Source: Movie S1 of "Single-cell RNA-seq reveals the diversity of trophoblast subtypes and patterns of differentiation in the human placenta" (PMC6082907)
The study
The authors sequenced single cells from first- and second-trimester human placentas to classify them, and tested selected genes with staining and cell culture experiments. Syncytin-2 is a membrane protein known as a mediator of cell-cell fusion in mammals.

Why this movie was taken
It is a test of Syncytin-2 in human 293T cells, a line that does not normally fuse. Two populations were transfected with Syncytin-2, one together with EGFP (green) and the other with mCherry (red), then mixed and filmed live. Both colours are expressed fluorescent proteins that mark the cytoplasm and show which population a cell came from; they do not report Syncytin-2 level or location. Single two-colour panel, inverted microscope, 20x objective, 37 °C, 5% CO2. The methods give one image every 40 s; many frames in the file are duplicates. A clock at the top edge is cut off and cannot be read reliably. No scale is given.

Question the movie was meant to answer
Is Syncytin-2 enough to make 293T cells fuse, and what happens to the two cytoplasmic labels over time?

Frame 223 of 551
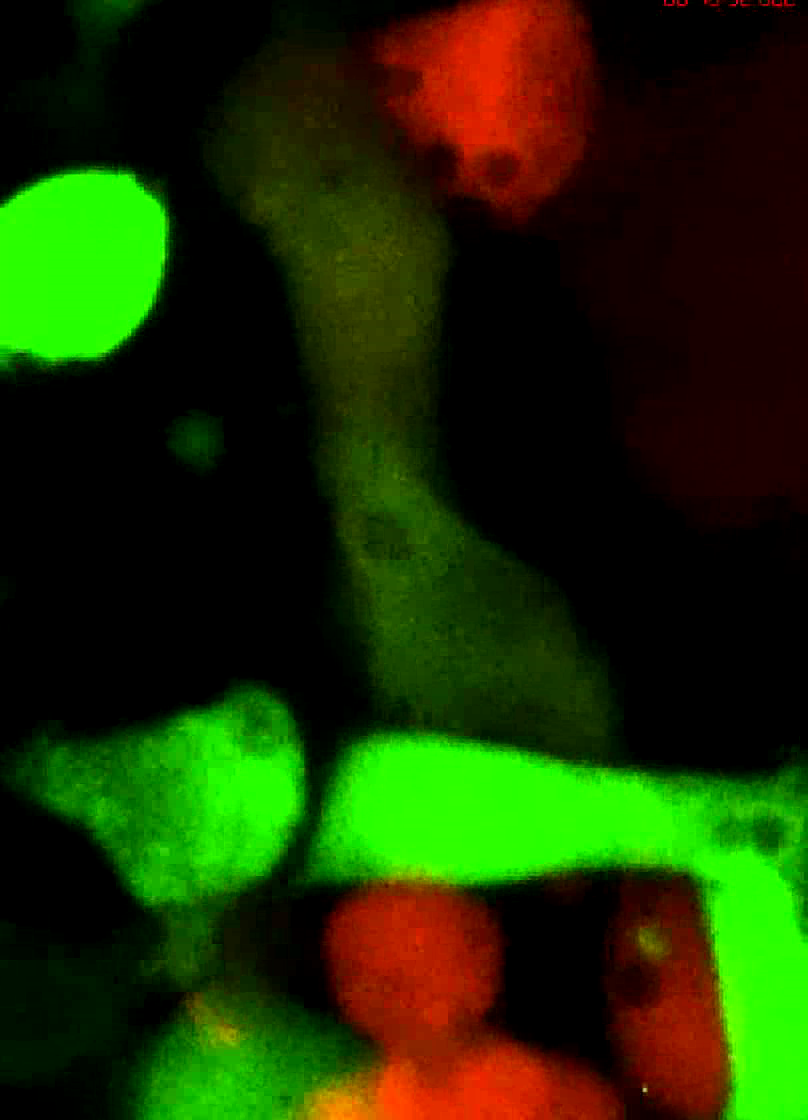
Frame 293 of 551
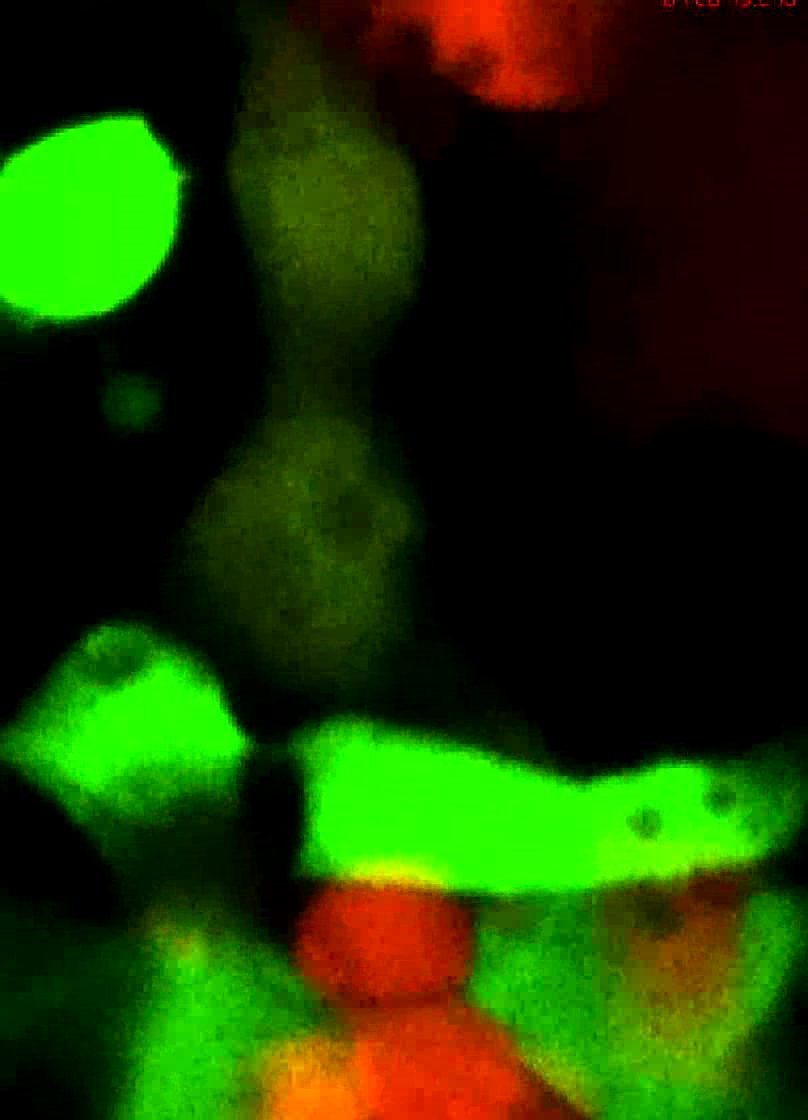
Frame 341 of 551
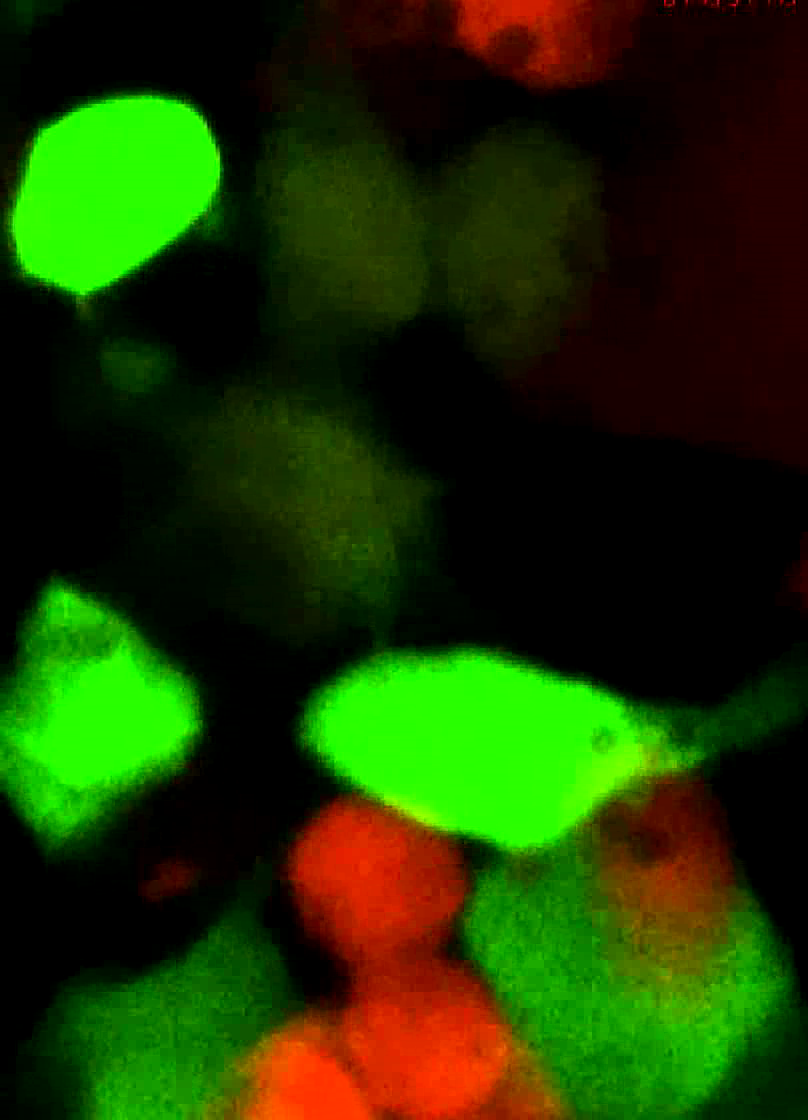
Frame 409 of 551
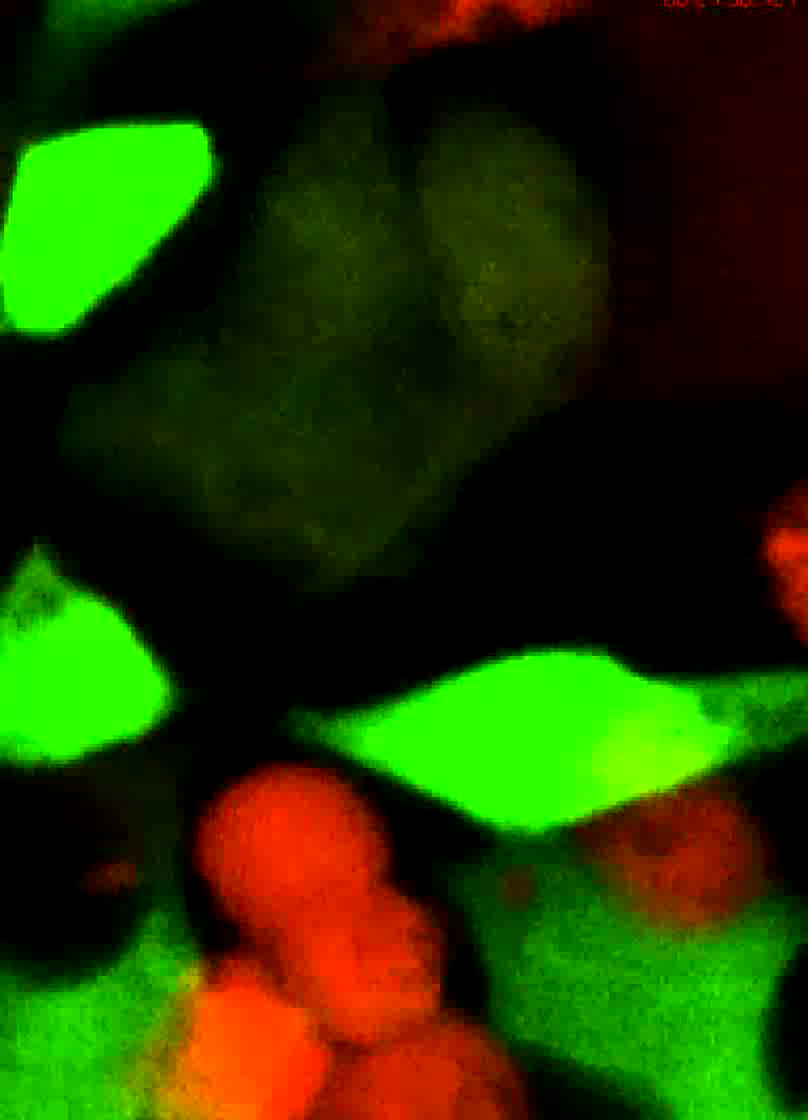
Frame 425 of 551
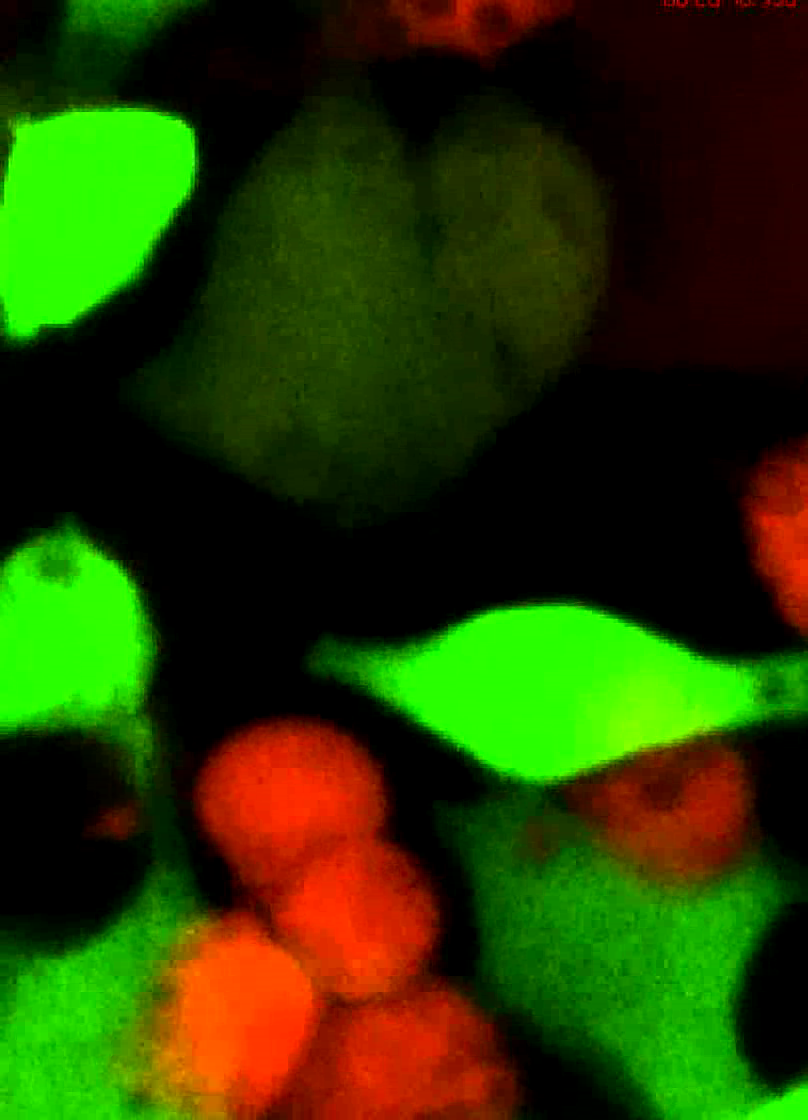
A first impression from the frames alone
The fused cell seems to take in a dark neighbour, which gains both labels together. Seen: nothing distinct is visible here at 299. By 315 a whole rounded body is faintly visible in both labels, and by 331 to 346 it approaches the upper lobe's level and ratio while that lobe dims. It appears as a full-sized shape that brightens, rather than as a growing lobe. Inference: mixed cytoplasm drains into an existing unlabelled cell, so a newly fused cell can fuse again. No nucleus-like dark centre is obvious as it fills, unlike the lower dark cell. That could mean a small, slow pore that lets the nucleus keep pace, or that this is a nucleus-free lobe.

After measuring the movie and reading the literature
Fused cell probably fuses with a dark neighbour
In one event in one movie, a cell already made by fusing a green and a red cell leaks both colours over about five to ten minutes into a cell-sized body that had been too dark to see, most likely by fusing with it, although no image shows that a cell was there beforehand.

First what is missing. Movie S1 has no transmitted light and its blacks are clipped to zero, so nothing shows a cell in the dark space before frame 298. That the fused cell fuses again is an inference from one event.

The observation holds. The space beside the upper lobe is empty in both channels up to 297. A spike appears on the lobe flank at 298-299 and a plume spreads from it over 301-307, so the body does not simply appear full-sized as the first reader thought.

Three things favour filling of an existing cell. Area stops growing at about 312-313 while brightness rises on until about 333. The body becomes even inside by 312 while still far dimmer than the lobe, as a narrow opening would give. And Movie S2, where the authors circle a non-expressing cell, shows the same course in 1 of 1 movie: near-final area within about six frames, then a doubling of brightness as the donor dims. Later the body keeps a waist for over 100 frames and then rounds up with the lobe into one.

Several measurements speak against or do not help. The lobe dims by only about 16% by 319; the larger later fall overlaps a second event at lower left, and its footprint dips 8% before recovering. Total green is steady, but an extending lobe would give that too. Red gained by the body first exceeds red lost by the donor, 600 against 230, perhaps from the red sheet behind it or from a weakly red partner. The early gradient is slower than free EGFP diffusion should be. No nucleus is seen. The lower-left event does not show area-then-brightness, so the signature with a two-colour donor is seen in 1 of 2 candidates.

I give fusion with a dark neighbour about 72%, and a fast lobe that later thickens about 22%.

The paper already reports the general fact, that a Syncytin-2 cell fuses with a non-expressing one. Fig. 2g prints the extra body from 2 h 08 without marking it, and the movie legends do not mention it. HEK293T are reported to express the receptor, and syncytia that go on fusing in flat culture are described for HIV. What is left as new is small: a donor that is already a two-colour fused cell, and the caution that the cell outlined at 3 h 44 may come from more than two cells. A membrane dye and a nuclear marker would settle it.

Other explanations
1. Fast extension or bleb of the same syncytium that later thickens, about 22%. For: spike at the lobe edge, growing area over 301-309, no nucleus, slow gradient, an 8% dip in lobe footprint at 328-343, steady total green. Against: brightening continues after area stops, footprint unchanged at 312-319 and back at 348, lasting waist and granules, Movie S2 signature. Widefield brightness mixes concentration and thickness, so it is not excluded.
2. Part of the same cell or another double-labelled cell moving into focus, about 5%. For: gain of red beyond donor loss at first. Against: starts at the contact and spreads outward instead of sharpening as a whole.
3. Display, bleed-through or compression artefact, about 1%. Duplicate and blocky frames exist and distort the faintest stage, but both channels rise over many distinct images and the body persists over 150 frames.
4. Takeover of the red sheet cell: excluded as main recipient, since the sheet stays at green 0 beside the body.

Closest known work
Nearest: PMC6082907 (source, opened): a Syncytin-2 293T cell fuses with a non-expressing dark 293T cell, Movie S2. Same filling; left as new here is only that the donor is already a two-colour fused cell, n = 1.
PMC10747188 (opened, passages): HEK293T express the receptor MFSD2a; fusion index of Syncytin-2-transfected HEK293T. Same fusogen and line; endpoint only in the passages read.
PMC11444194 (opened, passages): 293T fuse with BeWo in a syncytin-dependent manner into large sheets; split-GFP, no single-event kinetics in passages read.
PMC4690882 (opened, passages): HIV syncytia in 2D culture continue to fuse with uninfected cells. Same principle; different fusogen and cells.
PMC9989925 (opened, passages): Syncytin-2 fusion assay in 293T, MFSD2A as receptor; endpoint only.
No paper found with a two-colour Syncytin-2 syncytium filling a dark third cell; the search covers titles and abstracts of open papers only.

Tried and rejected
- Dark cell as a silhouette before 298, gain 10: black is clipped, neither presence nor absence can be shown.
- Plume as uniform filling seen through a display threshold: rejected before about 311, accepted after.
- Red mass balance: did not balance at 312-319; confounded by the sheet.
- Steady total green: true, but withdrawn as evidence for fusion over extension.
- Lower-left event as a repeat: not a clean repeat, withdrawn; so is the claim that cells are recruited one by one.
- Late label loss as dilution into several dark cells: not measured, withdrawn.
- Unlabelled versus weakly red partner: undecided.
- Nucleus: none identifiable.
- Clock: unreadable. Green profile of the first fusion: too crude to use.

